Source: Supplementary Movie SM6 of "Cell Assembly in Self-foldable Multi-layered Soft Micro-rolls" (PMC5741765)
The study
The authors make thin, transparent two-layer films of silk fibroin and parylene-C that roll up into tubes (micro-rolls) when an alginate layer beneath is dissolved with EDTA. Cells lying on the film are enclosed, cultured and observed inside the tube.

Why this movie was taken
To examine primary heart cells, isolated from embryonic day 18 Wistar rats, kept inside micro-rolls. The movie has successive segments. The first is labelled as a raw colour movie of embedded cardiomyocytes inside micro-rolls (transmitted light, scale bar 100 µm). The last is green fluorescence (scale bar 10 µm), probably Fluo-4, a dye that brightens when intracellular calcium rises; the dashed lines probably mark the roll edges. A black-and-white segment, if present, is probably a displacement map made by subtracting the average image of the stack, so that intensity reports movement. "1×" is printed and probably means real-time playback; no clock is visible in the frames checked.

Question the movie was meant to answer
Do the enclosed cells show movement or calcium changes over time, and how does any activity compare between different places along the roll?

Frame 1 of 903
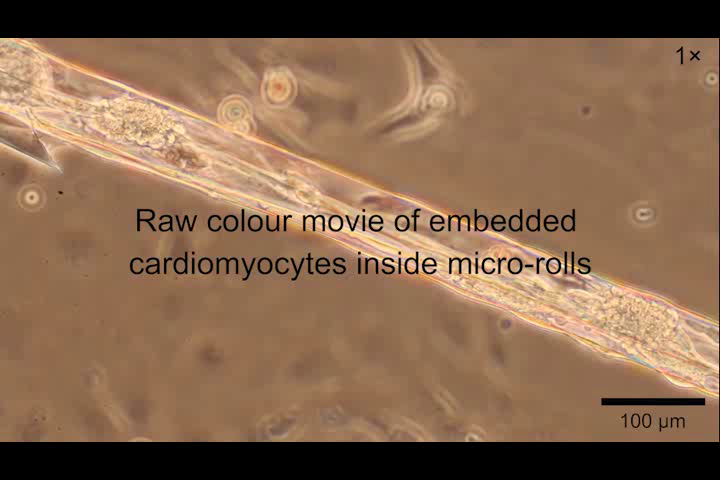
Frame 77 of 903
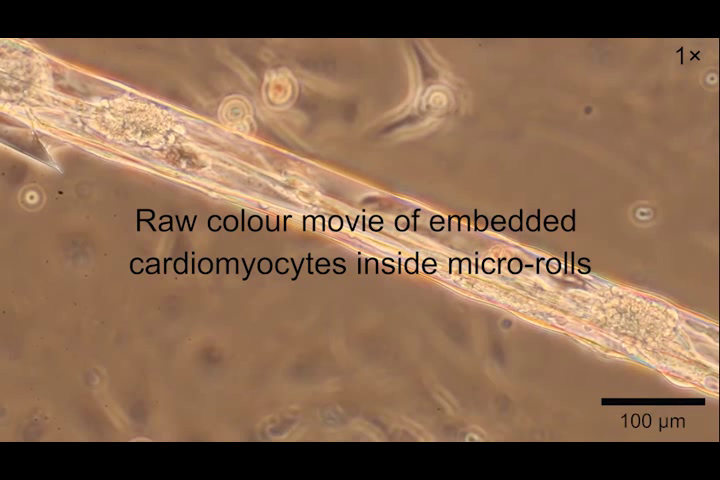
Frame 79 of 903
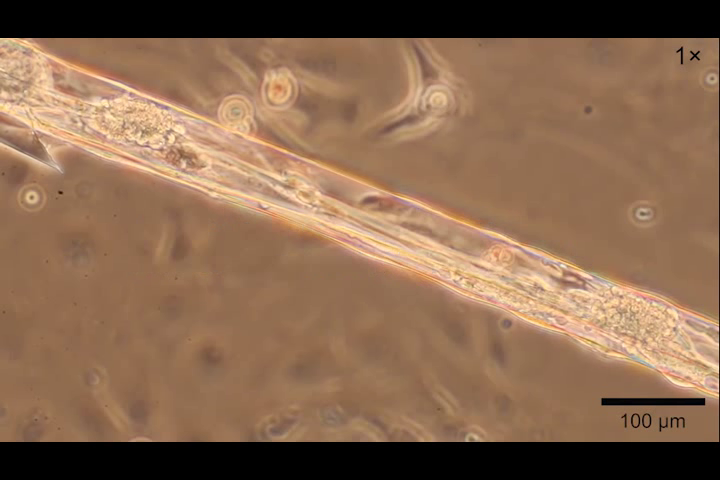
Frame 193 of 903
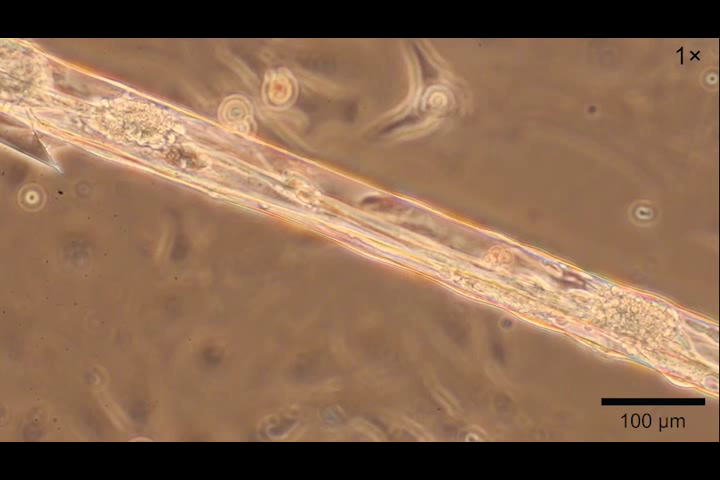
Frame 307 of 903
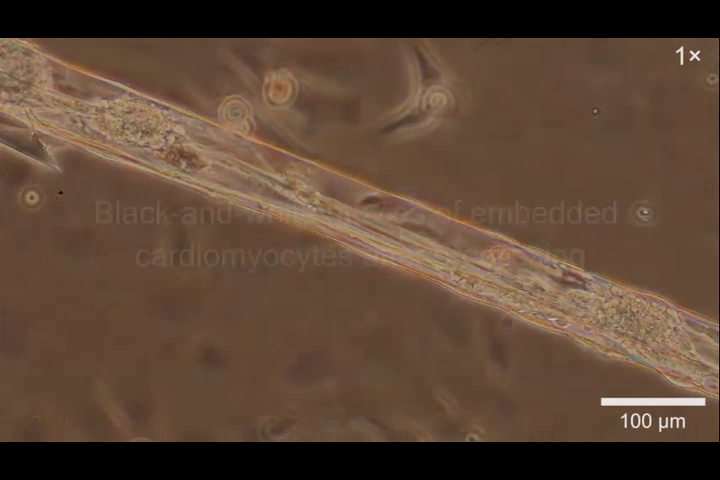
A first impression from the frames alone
Beats alternate in form: local shortening, then a whole-roll sideways shift. My notes record contraction of both aggregates near frames 9, 67, 125, 183 and 240. Sideways shifts of nearly 1 µm without local shortening fall near 41, 99, 155 and 213. Alternate-beat failure is known in cardiac tissue as 2:1 block, and alternating strength as mechanical alternans. Either fits, as would two regions firing in turn. Which of these applies in tissue held by a compliant film is not explained by the background. That the driver lies out of view is inference.

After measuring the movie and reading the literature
Heart-cell clumps in the roll skip alternate beats
In one soft tube filmed for ten seconds, two clumps of rat heart cells contracted on every second beat of a rhythm that moved the whole tube every time, then contracted twice in a row, which looks more like a signal that often fails to get through than like strong and weak beats.

This is one roll, filmed for about ten seconds, with no voltage or calcium recorded in the same field. The mechanism below is therefore inferred.

The first reader proposed that beats alternate between local shortening and a sideways shift of the roll. The alternation is real, but these are not two forms of beat. The roll shifts sideways on 10 of 10 tracked beats, about every 28.8 frames (0.96 s), and cells outside it move each time. What alternates is an added contraction of the two aggregates: present on beats 1, 3, 5, 7 and 9, and empty in the near aggregate on beats 2, 4, 6 and 8 (0.74-0.79 against 0-0.01 px). The far aggregate keeps a residual of up to 0.13 px, about 12%. Still debris excludes camera shake.

The reader missed beat 10. Both aggregates contract again at frames 266-270, directly after beat 9, and beat 11 is empty. This contraction is near full, and it starts about 37-57 ms later after the sideways onset than four spaced contractions do. The delay survives correction for the fade-out and use of the rising edge alone. It is a single event, and the movie's processed copy reproduces it in one area but not in the other.

I favour intermittent, mostly 2:1 failure of activation to reach this part of the roll (about 65%). In its favour are the near all-or-none response, the constant lag to each driving beat, and a late but near-full response at short recovery. Graded alternans predicts small rather than absent beats, and a weak tenth beat. An independent half-rate pacemaker would not fire one driving period later. Failed calcium release on alternate beats, and triggering by stretch, remain open. The fluorescent segment shows another field with 5 of 5 transients of similar size, so the pattern is not general.

Fig. 4b of the paper plots the same alternation, and two tall peaks in succession near 8 and 9 s. The text reports synchronous contraction at about 1 Hz, and the supplement says that the plotted intensity does not measure displacement. The short peaks are probably residual roll motion (inference). In this recording, then, the two aggregates contracted on 6 of 11 beats, nearer 0.5 than 1 Hz.

Block at 2:1 with delay is known in cultured heart cells, for example an isthmus paced at 6-6.5 Hz (PMC6610482). What is left is the setting: a spontaneous case near 1 Hz inside a roll. Imaging calcium or voltage over the whole roll while pacing, in several rolls, would decide.

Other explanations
Alternans, i.e. weak contraction or failed calcium release with normal excitation (about 18%). For: 9 beats of strict alternation; far residual up to 12% on skipped beats. Against: near pair is empty on 5 of 5 skipped beats; the contraction after the shortest recovery is near-full (1 event). Complete alternate-beat calcium failure is not excluded.

Stretch-triggered contraction rather than electrical spread (about 10%). For: roll motion precedes local contraction. Against: sideways motion is as large or larger on skipped beats. Not tested.

Independent half-rate pacemaker in the aggregates (about 6%). For: different regions differ. Against: constant lag to the drive, then firing one drive period later (1 event).

Camera shake, splice or display artefact (<1%). Against: still debris, continuous outside-cell rhythm, same sequence in the processed copy and Fig. 4b.

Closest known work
Nearest opened: PMC6610482, hiPSC atrial-like cells in a narrow isthmus, optical mapping: 2:1 conduction block with delay at 6-6.5 Hz pacing. Same: 2:1 failure with delay. Differs: voltage recorded, fast pacing, flat culture.

PMC5741765 (opened): the source; plots the alternation without describing it.

PMC11666346 (opened): isoproterenol-induced alternans in hiPSC heart tissue. Same: every-other-beat pattern. Differs: small beats are graded, not absent.

PMC8313529 (opened): compressed spheroids synchronise mechanically, with irregularity and arrest; bears on the stretch rival; no 2:1 locking in passages read.

PMC5644204 and PMC6864514, opened by keyword: no 2:1 passage found.

Left as new: only the setting and rate, spontaneous ~1 Hz beating in one rolled-film tissue with motion read-out. No match in ten searches; weak evidence of absence.

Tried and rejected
Camera shake: still debris. Sideways shift as a separate beat form: present on 10 of 10 beats; its size at mid-roll is smaller on contracting beats (0.50-0.62 against 0.82-0.95 px), so shape does differ. Alternating cycle length: not seen within about half a frame to one frame. Fade as the cause of the beat-10 delay: brightness is constant to 265 and the rising edge, after gain normalisation, keeps the delay. Processed copy as a second test of the delay: mixed, A yes, C no. Near-far lag and the 3-4 frame left-right lag of the sideways motion: not interpreted as conduction speed, since waveforms differ and two pulls could overlap.

